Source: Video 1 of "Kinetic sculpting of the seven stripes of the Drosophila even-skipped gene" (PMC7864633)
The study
The authors film transcription of the even-skipped (eve) gene in living Drosophila melanogaster embryos, nucleus by nucleus, to measure how its transcriptional bursting varies over time and space.

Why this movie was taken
It is a whole-embryo overview, filmed with a 40x objective; the paper's measurements come from other movies at higher magnification. The embryo carries, from the father, a BAC transgene with eve and all its regulatory elements, in which the coding region is replaced by MS2 stem loops and the yellow gene. There is no other treatment. The mother supplies histone-RFP, which marks nuclei (red in the frames), and MCP-GFP, which binds MS2 loops in nascent RNA, so active transgene loci appear as fluorescent puncta (GFP channel; display colour not stated, presumably green). Single panel; each frame is a maximum projection of a Z-stack. The printed label gives the nuclear cycle (nc) and minutes, from nc10, 0.00 min, to nc14, 150.52 min. Frame interval is not stated. Scale bar 50 µm.

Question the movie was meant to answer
Where and when in the embryo is transcription from the eve reporter detected, and how does its distribution change over time?

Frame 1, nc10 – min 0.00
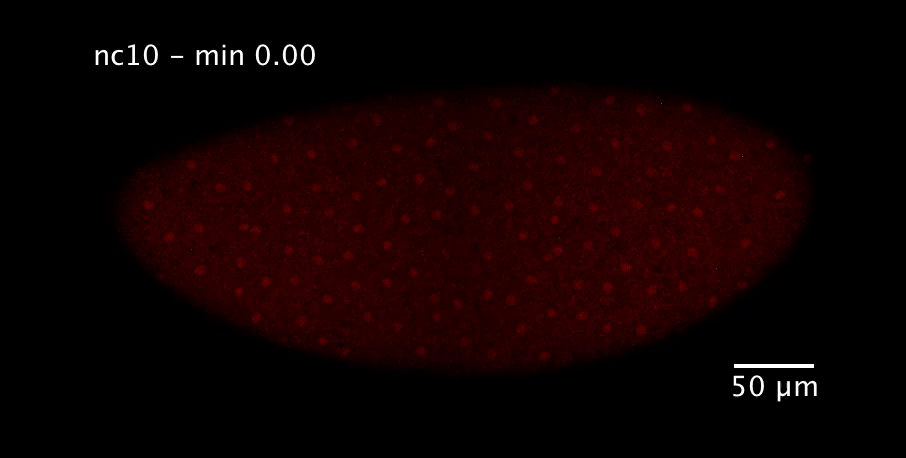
The embryo is a syncytium: its nuclei share one cytoplasm and divide almost in step, with only minutes of interphase between early mitoses. Work in other embryos shows that nuclei reach the cortex around nc9–10, divide there through nc13, and are enclosed by membrane during the long nc14. Over that time, maternal gradients such as Bicoid and the gap proteins they help pattern act on separate eve enhancers, eventually restricting eve to seven stripes along the head-to-tail axis.

The reporter follows that decision at its source. As RNA polymerase II transcribes the MS2 loops, maternal MCP-GFP binds the nascent RNA, so a nuclear punctum reports transcription in progress, not accumulated mRNA or Eve protein. Because the BAC comes from the father, each nucleus inherits one transgene allele, which replicates into sister copies.

At the start of nc10, the nuclei are few, small and widely spaced across the cortex, as expected with several divisions still to come. Histone-RFP marks them only modestly above a cytoplasmic haze, probably the large maternal histone pool awaiting new chromatin. No convincing MCP-GFP puncta appear within nuclei, so eve reporter transcription is not detected yet; at this magnification, brief or weak activity could be missed.

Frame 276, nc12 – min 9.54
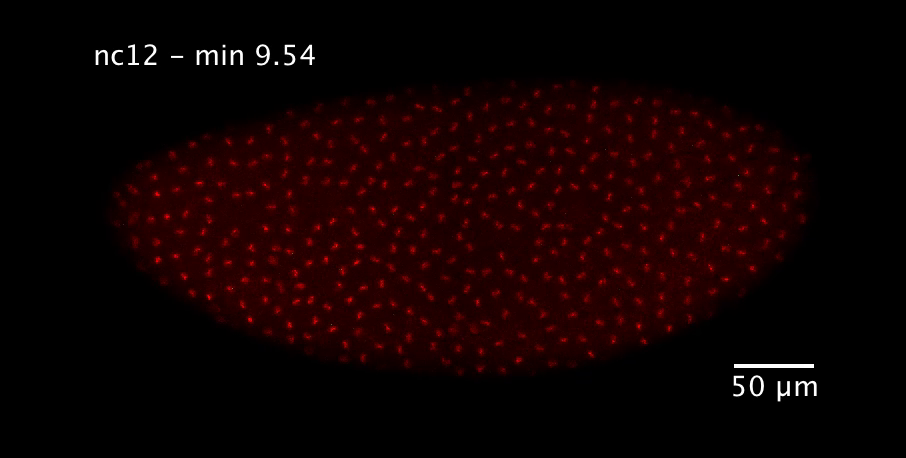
The embryo has begun transcribing the eve reporter, but mitosis keeps switching it off. The first puncta appear about 1 min into nc10; by 2–2.65 min roughly 40 nuclei carry one, mostly in the half that is probably anterior, and they fade by about 4 min as that division begins. They return more widely in nc11, reaching about 110 by 5–6 min, nearly vanish just after the next division, and are back by about 5 min of nc12. They dot many nuclei along much of the embryo, again more densely anteriorly, with no stripes. This suggests early activators, perhaps Bicoid and the pioneer factor Zelda, can engage eve before gap repressors are strong enough to carve boundaries.

Now, at 9.54 min of nc12, the nuclei are in mitosis: histone-RFP has collapsed from round interphase discs into compact, bright bars, many resembling metaphase plates, and almost no puncta remain. In other work, mitosis aborts nascent transcripts and clears most polymerase from condensing chromosomes. Each daughter locus must therefore restart, leaving only a few minutes per cycle for transcription. The two divisions since nc10 have packed the cortex much more densely.

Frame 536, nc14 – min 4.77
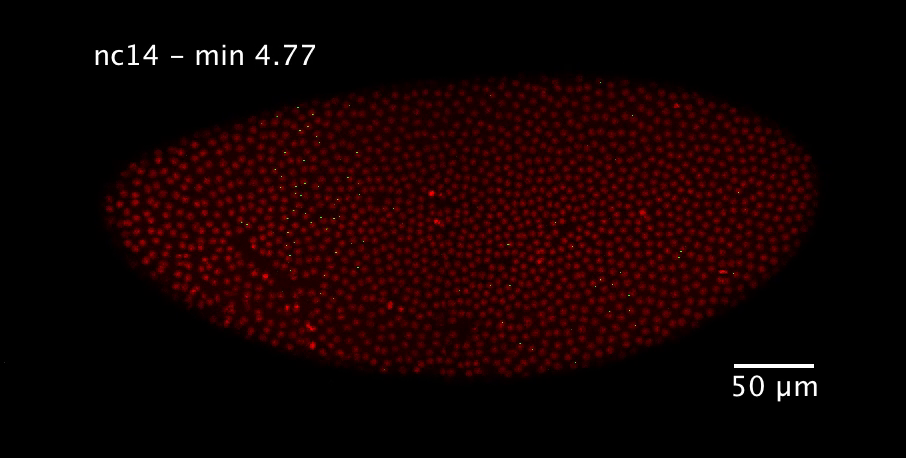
The embryo fires eve mainly toward the anterior, and each mitosis still resets it. Early in nc13 almost no loci fire. By 5.30 min, puncta are widespread and densest toward the presumed anterior. Between about 7.4 and 9.01 min, trunk and posterior puncta thin by nearly half while anterior ones hold steady, probably because strengthening gap repressors limit the initially permissive activation.

The nc13 division shows mitotic shutoff locally: at 12.72 min, most nuclei are in mitosis and silent, while puncta linger mainly where nuclei are still rounded, notably along one flank. The division runs as a wave, with the anterior tip separating its chromosomes at about 14.31 min and the trunk following by the start of nc14. The new daughters are silent at 1.06 min of nc14.

Now, at 4.77 min, transcription has restarted mainly in a loose band about a quarter to a third of the way from the anterior end, near where stripes 1 and 2 will form, with scattered posterior puncta. This probably shows which loci restart first rather than a boundary, because the trunk has had little time to reload. A few bright, irregular histone-RFP clumps among the crowded nuclei may be failed divisions destined for removal into the yolk.

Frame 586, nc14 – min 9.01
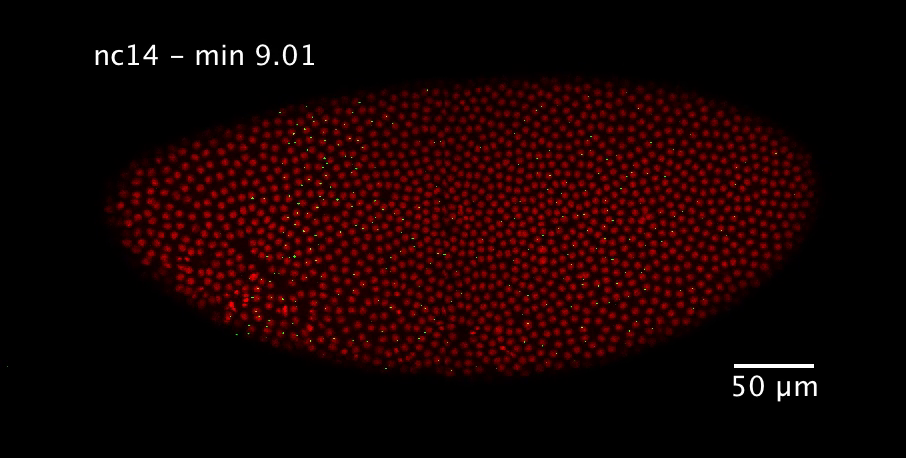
The embryo is broadening eve transcription from its anterior band into the trunk as more loci restart after mitosis. The band fills quickly, roughly doubling between about 5 and 7 min, then levels off, while trunk puncta keep climbing more slowly. By 9.01 min they are scattered through much of the trunk, the anterior band remains densest, and the anterior tip stays nearly silent. High Bicoid could explain the early anterior start; trunk enhancers probably need longer to assemble activators and load polymerase. Many trunk nuclei still lack puncta, as expected if loci fire in bursts or induction is incomplete. No stripes are resolved.

Histone-RFP brightens in rounded, evenly spaced interphase nuclei, probably through continued histone import. The bright clumps in mid-embryo fade from the cortex over several minutes, supporting removal of defective nuclei into the yolk, although a surface projection cannot show their descent.

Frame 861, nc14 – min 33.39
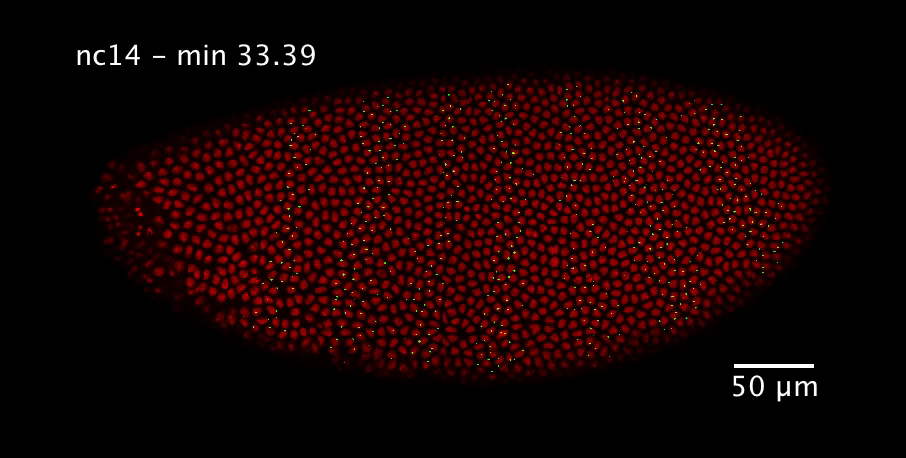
The embryo is now resolving broad eve activity into seven transverse stripes, each a few nuclei wide. By 13.25 min, loci cluster in broad anterior and posterior domains. Many then fall silent: active loci drop by about a third between roughly 15 and 22 min as gaps open. By about 19–21 min stripes 1–4 emerge, with a thin stripe 6 and a broad stripe 7 domain behind them. Stripe 5 is last. Its region fires strongly near 14 min, is nearly silent by 20 min, then returns as a clear stripe by 28–30 min, while stripe 6 refills too and total activity recovers. The early posterior domain therefore does not simply narrow; nuclei there switch off and on again, probably as control passes to stripe-specific enhancers. Other work shows Giant and Krüppel flanking stripe 2, and Hunchback and Knirps positioning 3+7 and 4+6. Patchy puncta within stripes fit bursting. The stripe layout supports the presumed anterior end.

Nuclei enlarge and crowd into irregular outlines, consistent with ongoing cellularization, though membranes are unlabelled. At the anterior tip, histone-RFP clumps appear, then small, dim, closely packed nuclei: possibly an abnormal local extra division, or nuclear damage.

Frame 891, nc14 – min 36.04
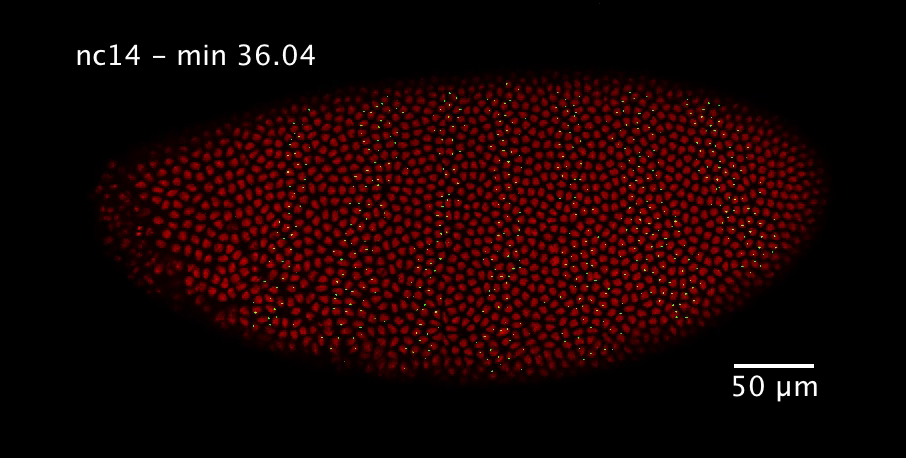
The embryo is holding and slightly tidying its seven-stripe program rather than redrawing it. All seven stripes stay in nearly the same places over these 2.65 min, and the interstripe nuclei remain mostly silent. Stripe 1 forms a more continuous file, in places only one or two nuclei wide, although single puncta come and go enough that further narrowing is uncertain.

That stability takes continued work. In other measurements, a polymerase finishes a gene of this size within a few minutes, so stripes lasting longer than that need fresh initiation. Different loci brighten and dim within each stripe, as bursting predicts, while the shared repressor boundaries hold. Eve protein from the endogenous gene may also be starting to reinforce stripes through the late autoregulatory element; this reporter cannot separate that from the early enhancers.

At the anterior tip, a few histone-RFP clumps become less conspicuous among dim nuclei, but their fate remains unclear.

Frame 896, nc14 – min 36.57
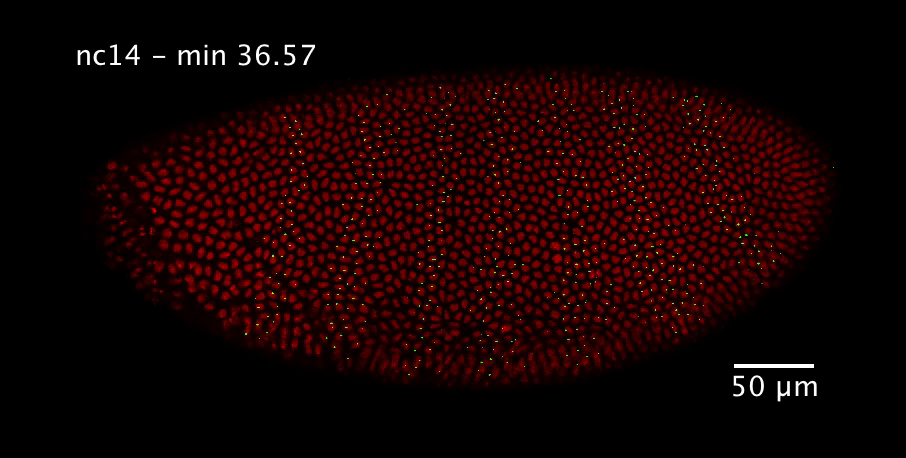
The embryo keeps the same seven-stripe eve program across this half minute. The stripes hold their places and the interstripe nuclei stay mostly silent, while individual loci within stripes differ from the previous frame. Stripes 3 and 5 look somewhat more continuous along the trunk, but over so short a step that could be bursting or a change in which loci are captured.

The striking difference is in the nuclei along the flanks: many now look like parallel columns, their long axes pointing inward from the surface. Thirty seconds is too short for so many nuclei to lengthen together, so the Z-stack probably shifted to sample deeper, showing these nuclei from the side. What it reveals is probably real: in other work, nc14 nuclei elongate along the apical-basal axis, with microtubules helping to shape them, as membranes grow down to make a columnar epithelium. Trunk nuclei viewed end-on still look compact, which fits that geometry.

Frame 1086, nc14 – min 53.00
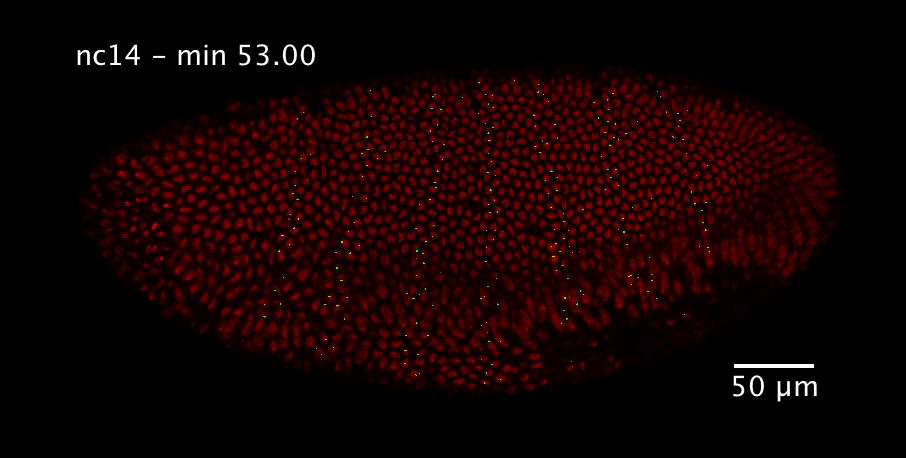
The embryo is moving from patterning to shaping, probably beginning gastrulation. From about 45 min, nuclei along the posterior part of one flank withdraw from the imaged surface; by 47.7–50.4 min the gap reaches mid-trunk, bordered by long nuclei aligned toward it. The stripes splay apart on this side, suggesting it is ventral, so this is probably ventral furrow formation. In other work, Twist and Snail drive apical actomyosin constriction there, carrying mesoderm inward and stretching its neighbours. Without membrane or myosin labels, I cannot exclude another fold or local tissue distortion.

Meanwhile, eve stripes narrow gradually, many to one or two nuclei across by 53 min, with fewer active loci. Repression probably silences stripe edges while late autoregulation sustains the cores; deeper nuclei could also hide some puncta. Stripes 6 and 7 sit further anterior, through shifting regulation, tissue movement, or both. Loci still fire in elongated nuclei beside the gap, so transcription persists while the tissue reshapes.

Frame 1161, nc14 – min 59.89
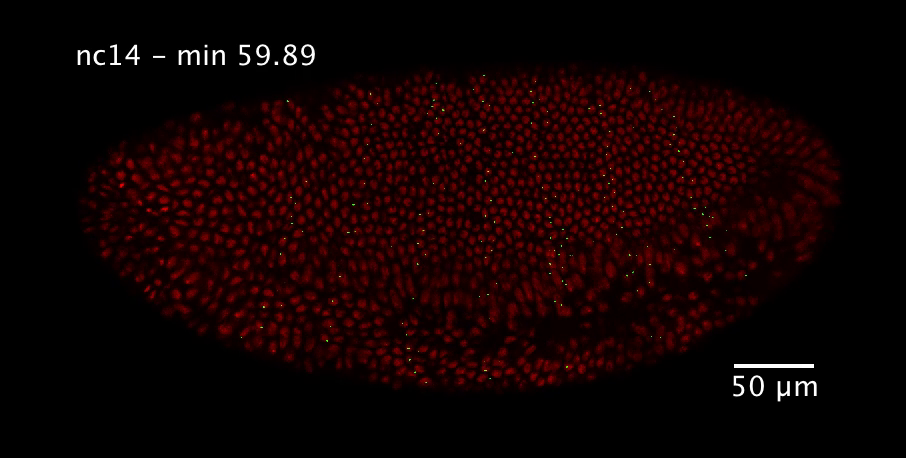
The embryo continues what is probably ventral furrow formation, and the opposite side of the presumed fold now comes into view. From about 54 min, rounded nuclei gather beyond the gap and by about 58 min form a broad posterior sheet facing the elongated nuclei on the near side. The remaining gap is a narrower cleft reaching mid-trunk. Two facing banks fit a fold better than damage: invaginating mesoderm would draw lateral cells toward the midline, though nuclei moving back into the imaged depth could look similar.

Meanwhile, eve transcription keeps declining, unevenly along the head-to-tail axis. Stripes 1–4 each lose about half of their active loci over these 7 min, whereas stripes 5–7 lose a quarter or less; stripe 5 keeps a dense cluster beside the fold. Late enhancer activity is probably waning at different rates, with tissue depth hiding some loci. Stripe 7's presumed ventral end bends and its puncta scatter posteriorly, probably because moving cells carry their active loci with them, although new activation is possible.

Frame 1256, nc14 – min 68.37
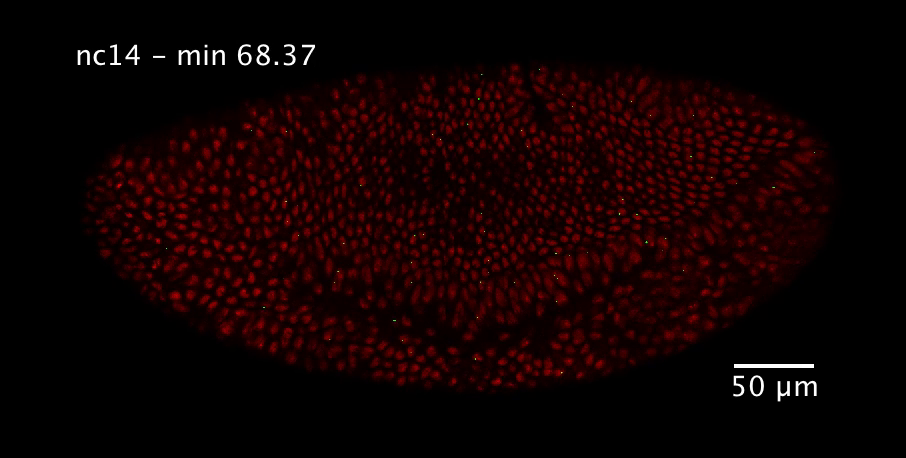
The embryo is probably beginning germband extension as its eve stripe program shuts down. A small cluster of active loci at stripe 7's presumed ventral end keeps its approximate grouping while moving roughly 40 µm toward the posterior pole and slightly dorsally, fastest after about 62 min. This favors carriage by moving cells over new activation. Nearby posterior nuclei become elongated toward the pole. In other work, polarized myosin drives cell intercalation while posterior midgut invagination pulls the tissue; Eve protein helps polarize these cells through Toll receptors, so the stripes help direct this movement.

The presumed ventral cleft fills with nuclei posteriorly, consistent with closure. From about 65 min, a notch opens on the opposite flank, probably a dorsal transverse fold.

Puncta fall most noticeably after about 64 min, leaving isolated loci instead of continuous stripes. Their loss from clearly imaged nuclei suggests genuine shutdown, although dim mid-trunk nuclei may have left the imaged depth. Eve protein could outlast this transcription.

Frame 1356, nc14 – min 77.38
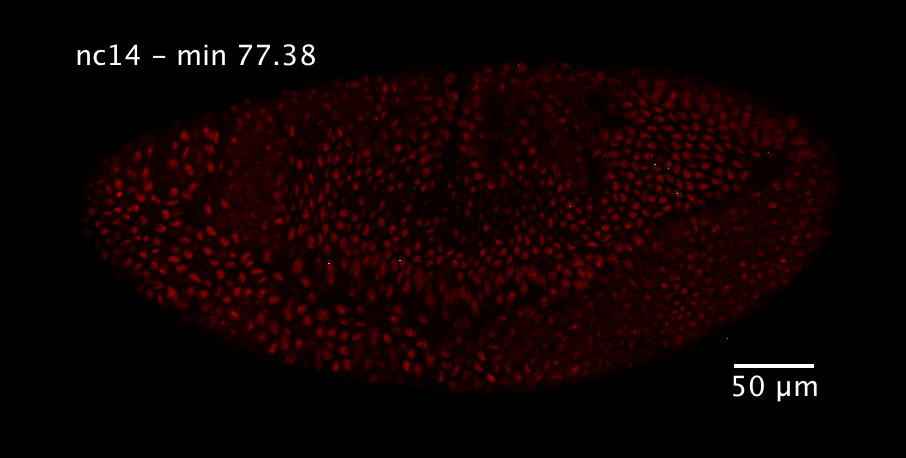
The embryo continues what is probably germband extension, while parts of its epithelium probably begin their cycle-14 divisions and the eve program is nearly extinguished. The few posterior loci still firing, probably from the late stripes, keep shifting toward the posterior pole, about 25 µm, as surrounding nuclei become rounder and regularly packed. The dorsal notch lengthens obliquely down the flank and posteriorly, and from about 72 min a second cleft opens anterior to it. This strengthens the dorsal fold reading: in other work, two transverse folds form here as junctions shift basally.

Presumed ventral posterior nuclei nearly halve in area and become about 40% more numerous while diffuse histone-RFP rises around them; undivided lateral neighbours keep their size. Those changes together favour patterned division over a depth shift, since histone leaves the nucleus when its envelope opens, although I see no clear mitotic figures. A band just ahead of stripe 1, near the head–trunk boundary, fills with the same haze and is probably another mitotic domain. In other work, such domains first appear in the head about 20 min after gastrulation starts (PMC12527948), close to the delay here.

Puncta drop to about ten, even among sharp nuclei, so shutdown is real. One anterior trunk locus apparently persists throughout, implying repeated initiation. A dot outside the embryo warns that isolated spots can be noise.

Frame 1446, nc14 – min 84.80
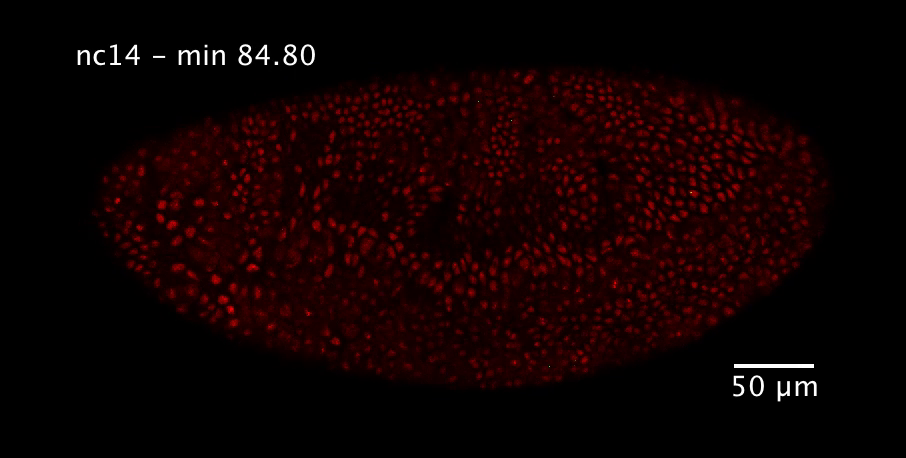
The embryo has nearly finished its eve stripe program, and its surface now breaks into regional patches of nuclei. One bright posterior locus persists, while the long-lived anterior trunk locus, still firing at 79.50 min, is gone by 81.09 min. The few other faint dots are too isolated to call a pattern. The surviving posterior locus now stays nearly in place, so this part of the tissue has probably slowed its posterior movement.

Dim, small ventral nuclei spread from the posterior into the anterior trunk, and a tight cluster of small nuclei emerges dorsally by 83.74 min. Larger nuclei remain in parts of the head. In other work, local String/Cdc25 expression releases cycle-14 cells into mitosis by domain, leaving smaller daughters; that probably contributes here, but no clear mitotic figures appear and a depth shift could mimic some of it.

A nucleus-poor hollow widens in mid-trunk from about 80 min, at the lower end of the anterior dorsal cleft, probably as cells sink or leave the imaged depth.

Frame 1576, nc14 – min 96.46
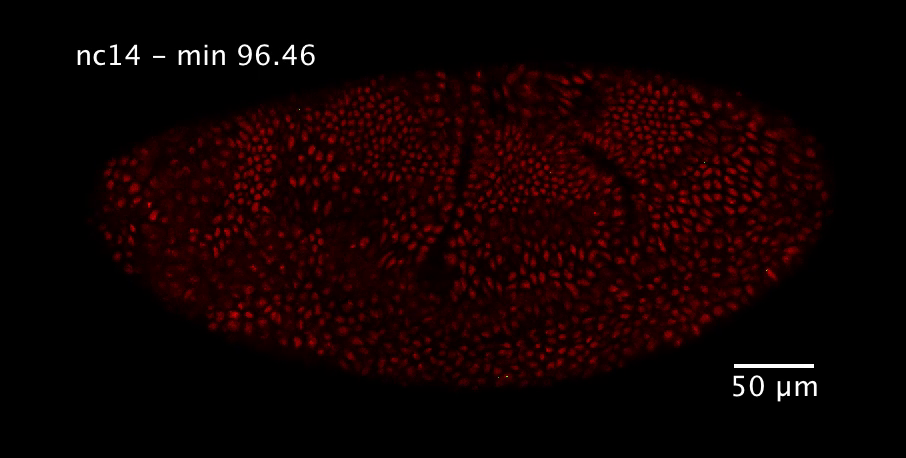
The embryo is deepening its two presumed dorsal folds while nuclei fill the flank between them. The posterior cleft becomes a curved line by about 87–89 min, and the anterior one sharpens later, by about 93–94 min, running into the earlier hollow, which supports folding there. The small-nucleus cluster between them spreads into a dense sheet by 91 min; recent divisions and compression by the extending germband probably both contribute. At the dorsal edge, new gaps bordered by elongated nuclei appear by 94 min, perhaps as the germband tip pushes forward.

In the head, most large ventral nuclei give way to smaller ones by about 91 min, strengthening the mitotic-domain reading. A few compact histone-RFP bars in mid-trunk could be metaphase plates.

The last posterior eve locus has gone. Most remaining dots change position between frames, but one near the posterior ventral edge lasts from about 93 min; its bright histone-RFP neighbour leaves renewed transcription or debris possible.

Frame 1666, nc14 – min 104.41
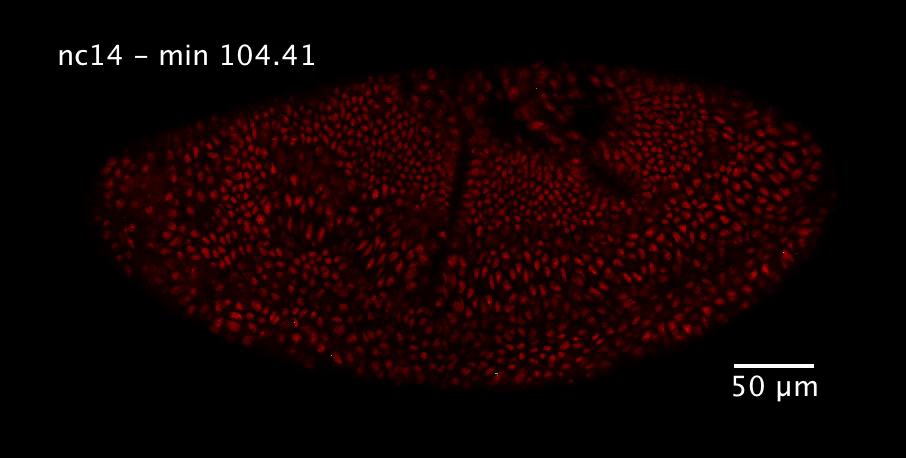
The embryo is probably continuing germband extension, and its two presumed dorsal folds now diverge. The posterior one straightens by about 100 min, then shortens and blurs, while the anterior one stays a long, sharp cleft. Extending germband probably compresses and flattens the posterior fold. The dense nuclear sheet between the folds persists, and most elongated nuclei on the banks of the anterior cleft point into it, as columnar cells would where their sheet bends inward; that supports a true fold over a simple gap. At the dorsal edge, two nucleus-poor pits deepen by about 102 min, flanking elongated nuclei that may be amnioserosa or the invaginating germband tip.

The dim mid-flank band and the mid-trunk hollow partly refill with nuclei, so those cells were probably deeper or out of focus rather than lost.

No eve pattern returns. The posterior ventral punctum persists, drifting about 15 µm posteriorly and dorsally, so it travels with the tissue; transcription or attached debris still fit. Another lasts at the mid-ventral edge. A third sits inside a nucleus-free pit for several minutes, showing that persistence alone cannot establish transcription.

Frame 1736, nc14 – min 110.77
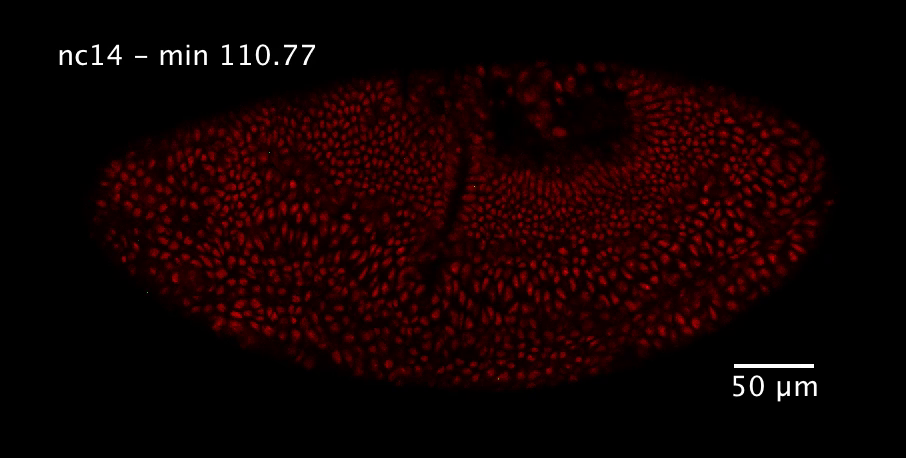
The embryo is opening a nucleus-poor hollow on its dorsal side between the two folds, probably as its amnioserosa thins. The posterior pit widens, and by 109–110 min both pits join along their ventral side into one broad hollow holding a few large nuclei. In other work, cells spanning the dorsal folds become the flat amnioserosa (PMC11234378), which fits its place and its sparse, large nuclei. Along the ventral and posterior rim, elongated nuclei point toward the hollow, so the bordering epithelium is bending inward or being stretched. A posterior midgut pocket carrying large pole cells would also have an inward-bending rim, and without membrane labels I cannot exclude it.

The posterior dorsal fold fades by about 107–109 min as nuclei become continuous across it, which supports flattening, while the anterior cleft persists.

The eve program stays off. The posterior ventral punctum is gone by 105.47 min; the mid-ventral one persists nearly in place, still too isolated to establish transcription. Newly seen dots elsewhere are also isolated and form no stripe.

